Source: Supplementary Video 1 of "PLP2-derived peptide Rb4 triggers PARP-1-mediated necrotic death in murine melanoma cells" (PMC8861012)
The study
The authors test Rb4, a synthetic peptide from the N-terminal end of the protein PLP2, on B16F10-Nex2 mouse melanoma cells in culture and in mice. A scrambled peptide with the same amino acids in another order (Scr-Rb4) and untreated cells serve as comparisons.

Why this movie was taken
It is one of three time-lapse movies comparing untreated, Rb4 (0.15 mM) and Scr-Rb4 (0.15 mM) cells. Neither the caption nor the frames name the condition; it is most likely the untreated control, but Scr-Rb4 cannot be ruled out. B16F10-Nex2 cells were plated on a glass-bottom dish about 5 h before the medium was replaced, and filmed at 37 °C and 5% CO2 in a Nikon Biostation. Single panel, phase contrast, greyscale, no fluorescent marker. One image every 20 min; the printed clock runs from 0 h 20 min to 24 h 00 min. The frames print a 10x objective (the methods say 20x); there is no scale bar.

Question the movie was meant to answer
How do the shape, number and arrangement of the cells behave over 24 h in this condition?

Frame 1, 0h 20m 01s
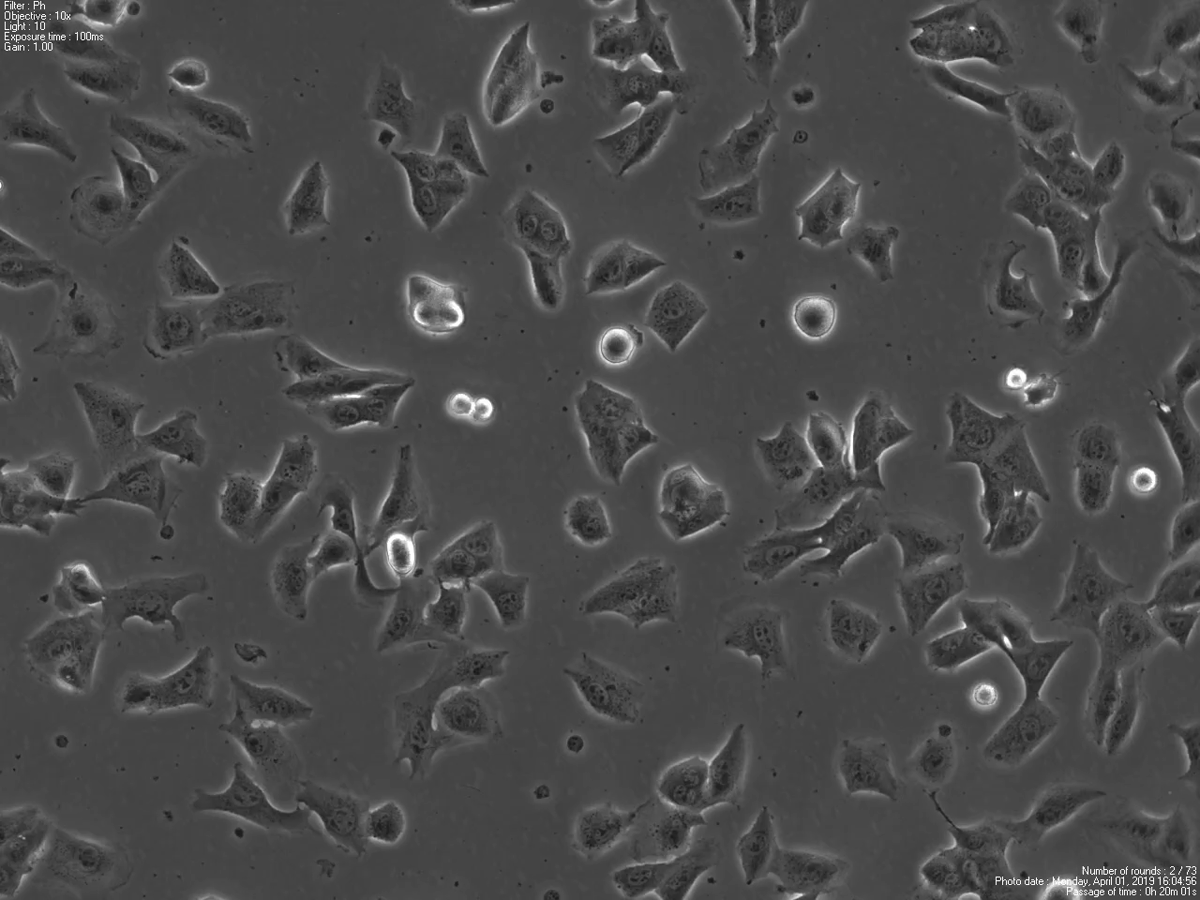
These are B16F10-Nex2 melanoma cells, a mouse tumour line that grows attached to a surface. Each cell grips the glass through integrin adhesions, while actin pushes its margin outward and myosin contraction pulls the body along, so shape reflects the balance between adhesion and tension. To divide, a cell loosens most of its adhesions, rounds up, splits and respreads, in fast-growing lines like this one roughly once or twice a day. The film asks whether spreading, migration and proliferation continue for 24 h in this condition, probably untreated, giving a baseline against which Rb4's effect can be judged.

At 20 min the population looks healthy and well attached. Most cells have flattened into polygons, spindles or tapered forms, thin enough for phase contrast to resolve nuclei with dark nucleoli. They sit singly or in loose clusters with nearly half the glass still bare, leaving room to move and multiply. Paired cells with matching outlines, such as the stacked pair in the close-up, are probably recent sisters. A few cells are round and refractile; some are probably in mitosis, but cells that have not yet spread, or are dying, look similar, and one frame cannot separate them. The bright sphere touching a small ragged body could be a late division with one daughter already flattening, or a dying cell with debris.

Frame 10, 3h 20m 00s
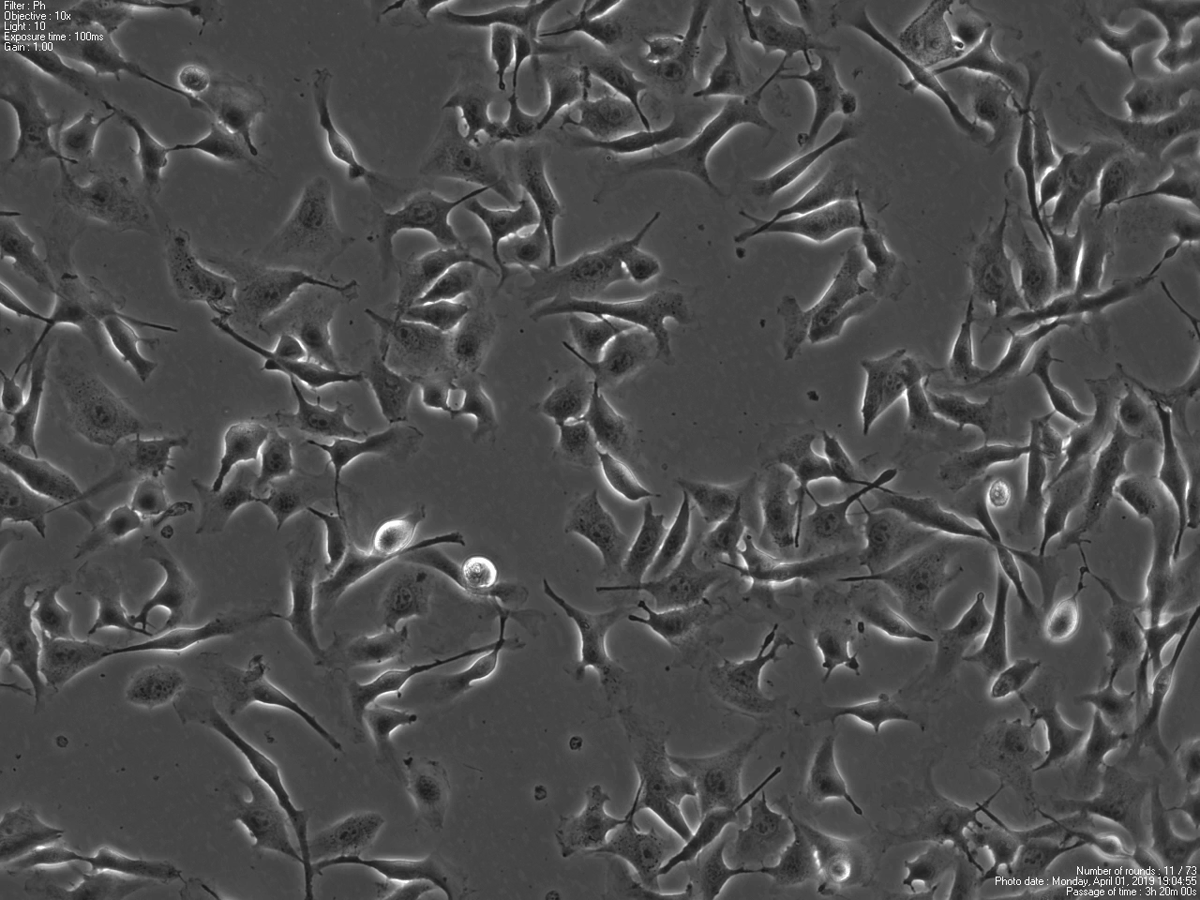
The melanoma cells have switched from settled spreading to active migration. Over three hours most compact polygons become spindles or branched cells with a broad front and a thin tail, and cells leave their original neighbours to form streams and loose chains. The change builds gradually and is obvious by about 2 h 20 min; the bare glass falls from nearly half the field to about a quarter by 3 h 20. Probably Rac-driven actin pushes the front forward while adhesions at the rear release slowly, drawing out tails; fresh medium and warming may have stimulated this, but the movie cannot show the trigger.

Division continues too. The bright doublet at 20 min was a cell finishing cytokinesis, since by 40 min it had become two spreading daughters. So was the sphere with its ragged partner: two flat cells lie there by 40 min. Another doublet at 2 h 20 min is followed by small attached cells. Such births help crowd the field, although cells entering from outside may add to it. Not every round cell is mitotic: one in the close-up stays round until 2 h, then flattens by 2 h 20 without cleaving, so it was probably slow to attach. The round cell higher in the close-up at 3 h is a different one.

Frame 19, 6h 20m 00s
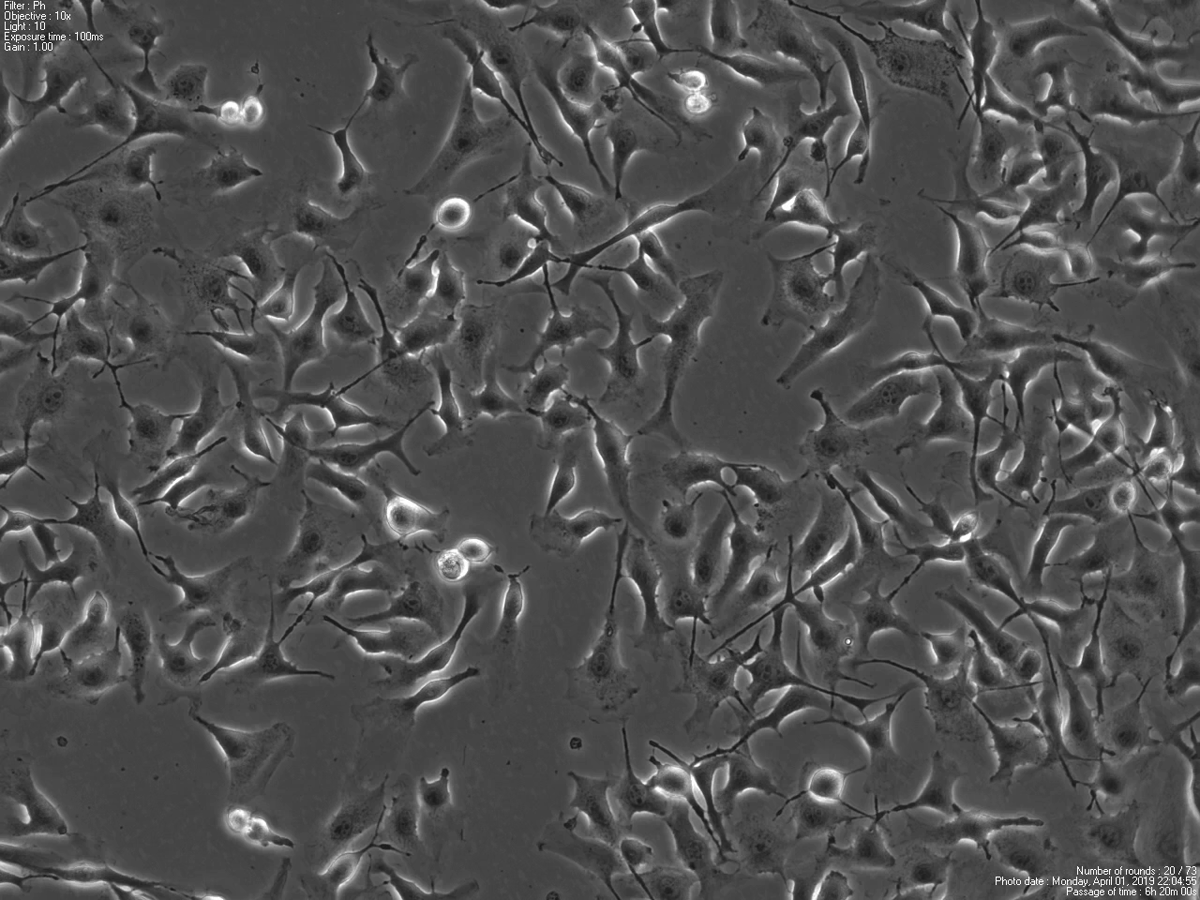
The melanoma cells are now filling the glass by combining migration with repeated division. In the right half of the field, one cell is rounded at 5 h, a doublet 20 min later and gone from that spot by 5 h 40, its daughters apparently flattened among their neighbours. That speed means the cells quickly rebuild adhesions after cytokinesis. Several separate doublets at 6 h 20 suggest further divisions, so the open areas shrink, although arrivals from outside may contribute.

Migrating cells keep changing partners, so the earlier streams persist only locally. More cells now carry several thin processes that touch or cross neighbours, giving a loose network. These are probably tails and exploratory protrusions stretched between adhesions, rather than stable junctions, since contacts keep changing.

Beside the central gap, one cell carries a granular sphere with a bright crescent, probably a neighbour's remains engulfed in a vacuole. It is nevertheless alive: it flattens from 4 h 20, rounds on two retraction fibres at 6 h and is a doublet at 6 h 20, the sphere in one half. Its neighbour is less clear: it crawls as a bright teardrop, spreads briefly around 5 h 40 to 6 h, then rounds again without cleaving.

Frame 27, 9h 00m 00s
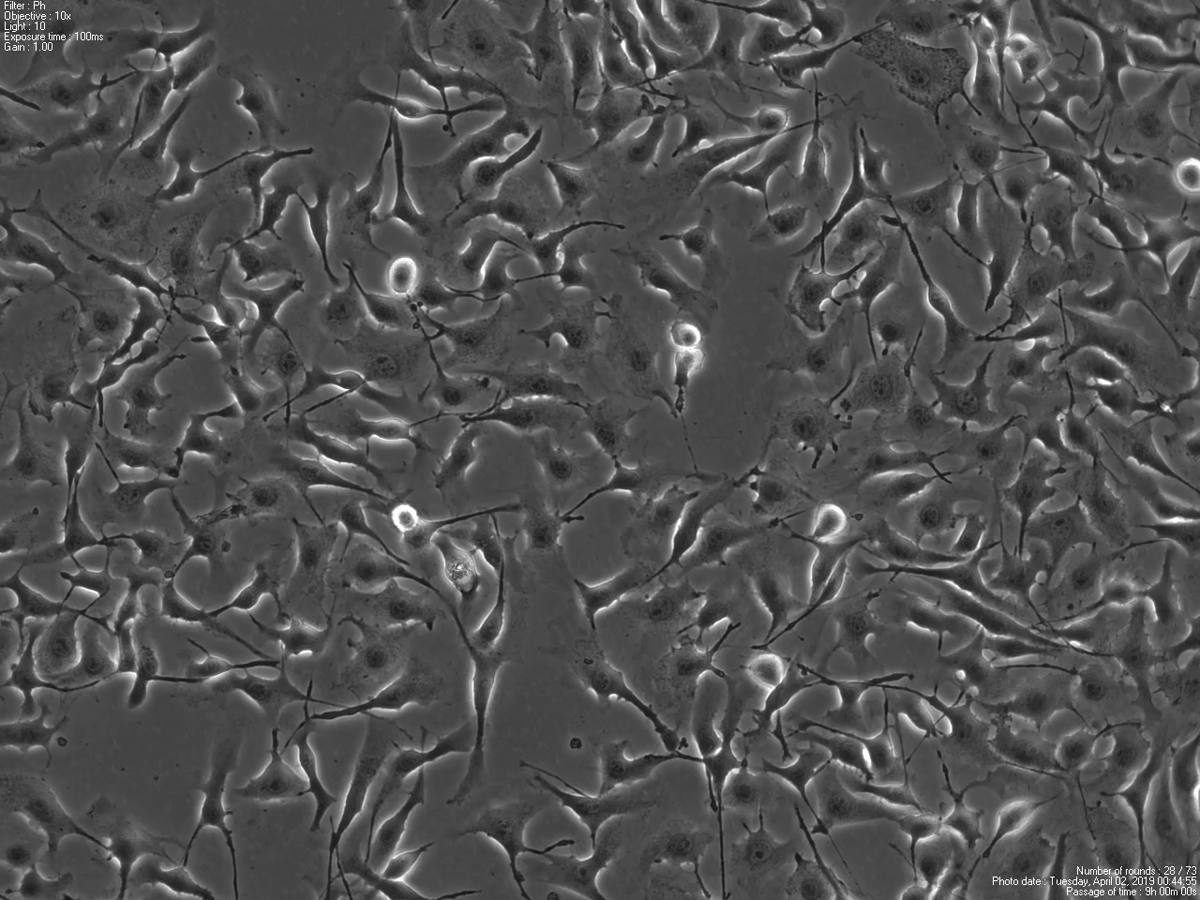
The melanoma cells keep dividing and spread further into the bare glass, so births and migration still outpace losses. Near the lower margin, two neighbouring round cells at 6 h 20 are both doublets by 6 h 40, and no rounded pair remains there by 7 h 20, which supports rapid mitosis and re-adhesion. At the right-hand gap, a broad, flat cell draws in to a triangle by 8 h 40 and is a doublet at 9 h, still moored by a long beaded strand. The strand is probably a retraction fibre marking old adhesions, and the split shows that a broad cell has not left the cycle.

Motility is uneven: most spindles change shape and neighbours, while one very broad, granular cell near the upper edge stays almost in place, probably held by its large adhesive area.

By the central gap, the sister without the engulfed body flattens by 6 h 40. The sister that kept it stays rounded for about two hours, then elongates with a tail by 8 h 40, so the load may delay spreading but does not kill it. The neighbouring round cell shrinks to a compact bright sphere by about 8 h 20 without dividing, perhaps stressed, arrested or dying.

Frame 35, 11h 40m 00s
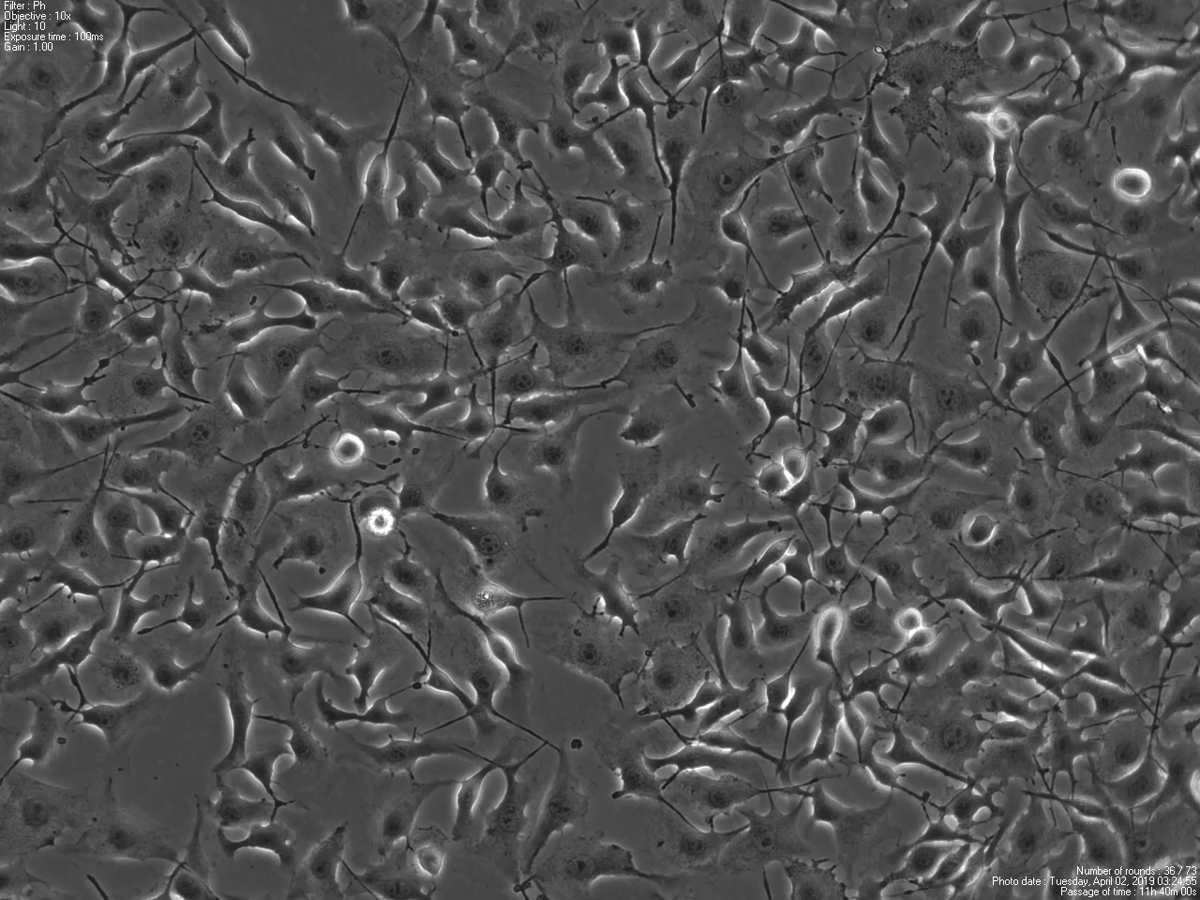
The melanoma cells keep the glass-filling programme going, and the central open spaces are now being closed by broad, flat cells as well as by spindles. The right-hand gap, an empty strip at 9 h, is largely crossed by spread cells and long processes at 11 h 40, when only about a twentieth of the field is still bare, probably because their lamellipodia meet little resistance on bare glass. Openings at the upper and lower left remain.

Divisions stay quick: a round cell below this gap splits at 9 h 20 and no rounded pair remains by 10 h; another is round at 11 h 20 and paired at 11 h 40. The doublet on the trailing strand has become two flat daughters by 9 h 20, still joined by a short process, probably the last of the bridge between them. So even a broad cell needs only about 40 min to draw in, split and readhere.

The long-rounded cell still does not divide. Its neighbour flattens by 10 h 20 around the granular body, which sits beside a clear space, probably a vacuole, and it extends processes by 11 h 40. It looks like a living host digesting engulfed material, though the movie has no marker for this.

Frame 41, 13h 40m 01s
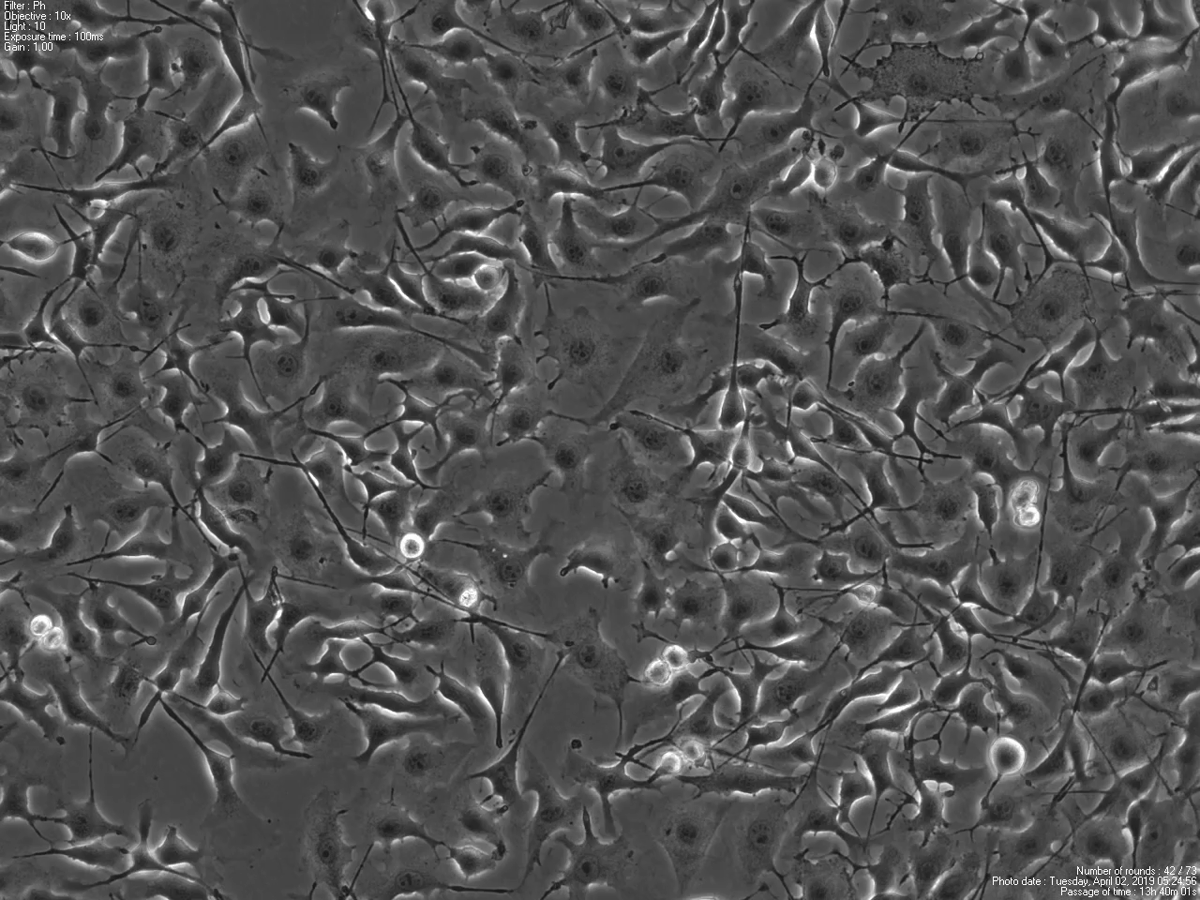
The melanoma cells are now in a busy phase of division, and each mitosis costs them only brief loss of spreading. Above the central gap, one cell is round at 13 h, a doublet at 13 h 20, and mostly respread by 13 h 40. At least four other separate doublets at 13 h 40 suggest further births. The overlap is probably chance in an unsynchronised population, not a coordinated wave.

Migration spreads the added cells: spindles rearrange between frames, and a cell now occupies the narrowing upper-left opening. The lower-left and lower-central openings persist. Two broad, flat cells near the centre hardly move in two hours, supporting the idea that a large adhesive area restrains movement.

The cell with the engulfed body draws in by 12 h and spreads again by 12 h 40, while the granules condense into one small, bright body that moves with it. The shrinking load fits digestion, and the host remains attached and motile. The long-rounded neighbour shifts slightly, still undivided, and is probably loosely attached.

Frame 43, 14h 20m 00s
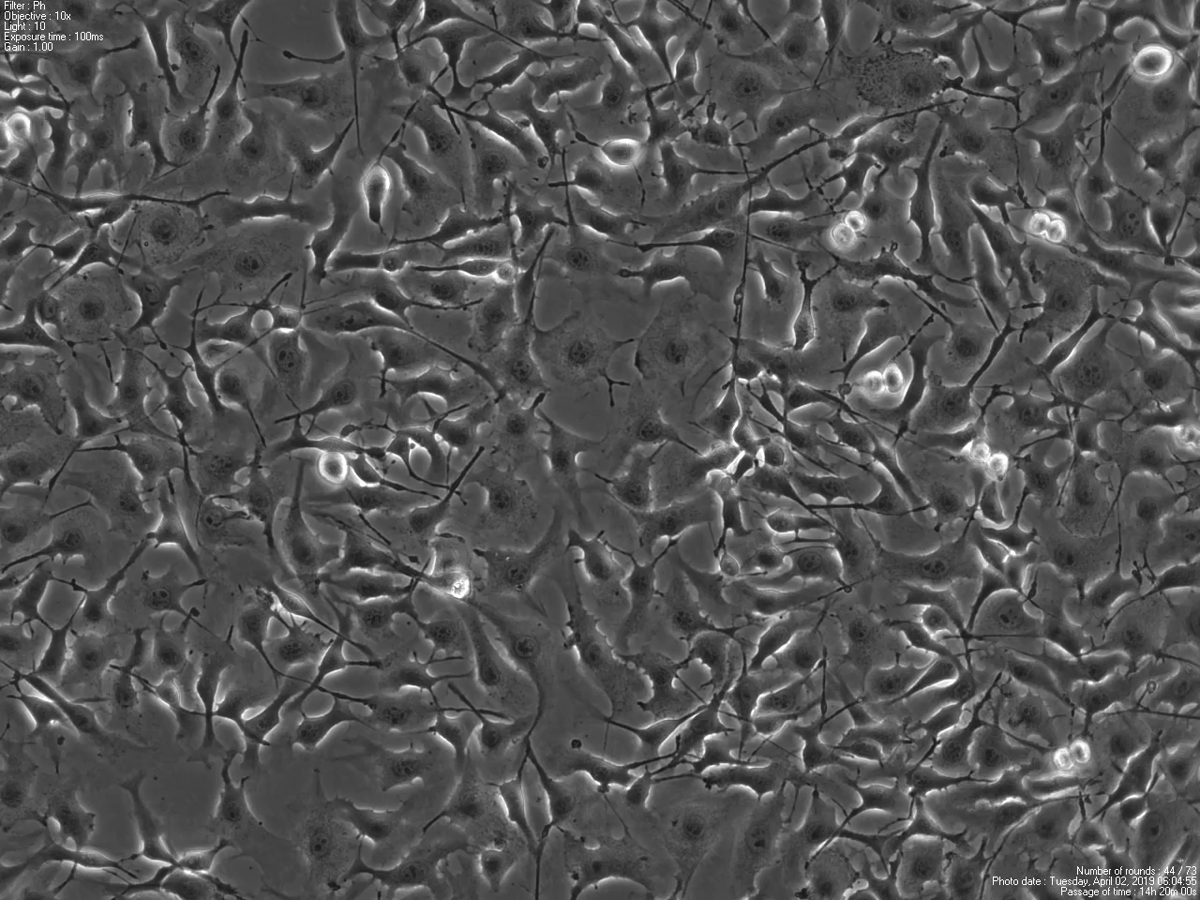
The melanoma cells keep dividing rapidly, and the daughters regain a spread shape almost as fast as they form. All four bright doublets seen at 13 h 40 have flattened or otherwise lost that shape by 14 h, whereas at least five others stand out at 14 h 20. One, near the lower right, was a single cell drawing in at 14 h. Most of the others had no clearly round precursor then, so rounding and cleavage probably fit largely within 20 minutes. Doublets are scarce at 14 h between the two peaks, which fits chance clustering in an unsynchronised population.

Space still limits little: spindles rearrange, while the broad central cells stay in place and the lower-left and lower-central glass remains open.

The long-rounded cell appears to recover. At 14 h it lies against the cell with the granular body and a thin flat rim surrounds it; by 14 h 20 one flat cell occupies the same spot. It has probably respread after some seven hours of rounding without a visible cleavage, which argues against death and fits a cell that was poorly attached or that left mitosis without dividing.

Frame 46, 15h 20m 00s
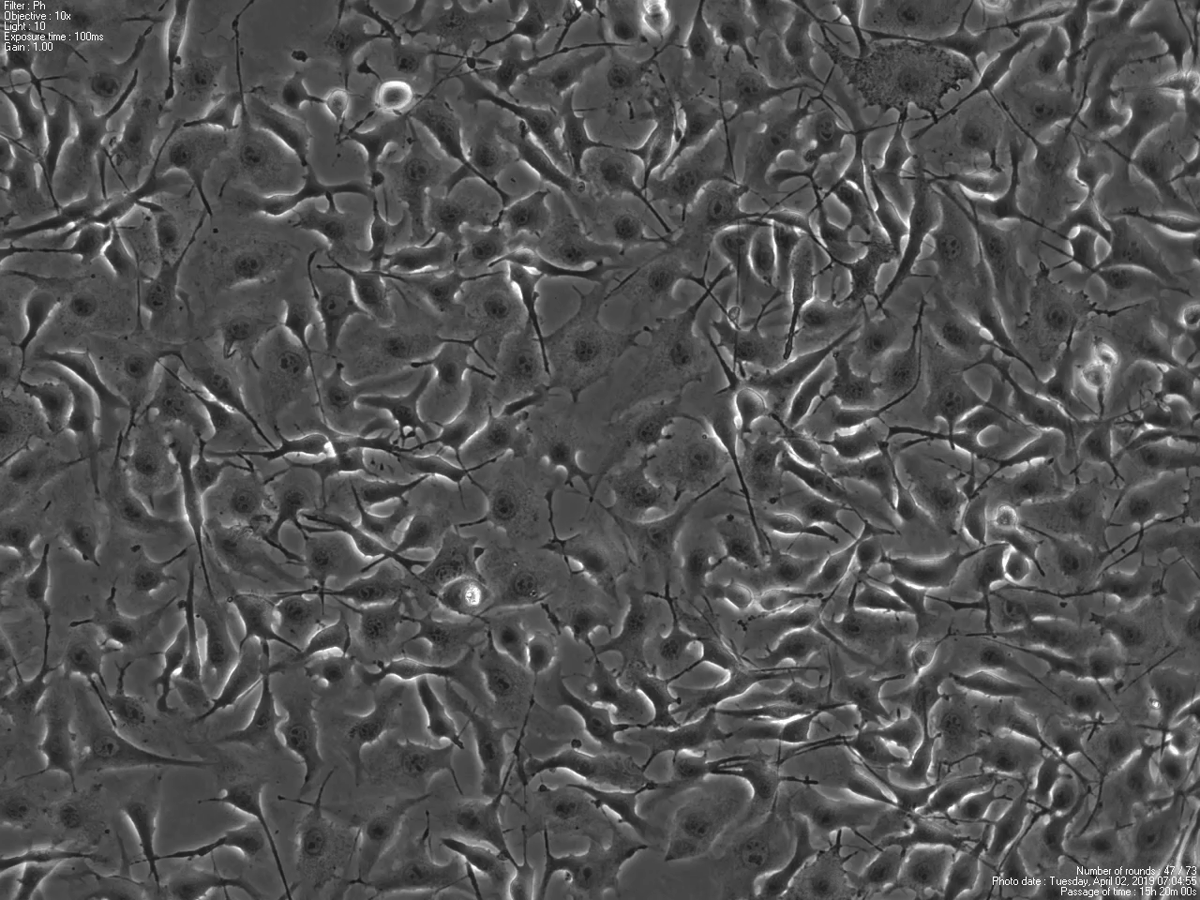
The melanoma cells keep multiplying, and broad, flat cells divide too. In the right half, one such cell is fully spread at 14 h 20, draws in to a diamond by 15 h, and stands as a bright pair 20 minutes later. It probably dismantled its adhesions while the actomyosin cortex stiffened, so a large footprint again does not mean it has left the cycle. The bright doublets of 14 h 20 have lost that shape by 14 h 40, as a round cell above the centre becomes a pair. Timing varies: another round cell at 14 h 40 is small and still poorly spread 40 minutes later, without clear cleavage.

Spindles and broad lamellae now narrow the lower-left and lower-central openings, helped by births and migration.

The bright granular body stays inside or on a flat cell whose own darker centre lies beside it. The once long-rounded cell next to it is spread and nucleated by 15 h, confirming recovery. The broad granular cell near the upper edge keeps a clear nucleus; its margin is notched where neighbours meet it, perhaps from contraction, but it remains attached.

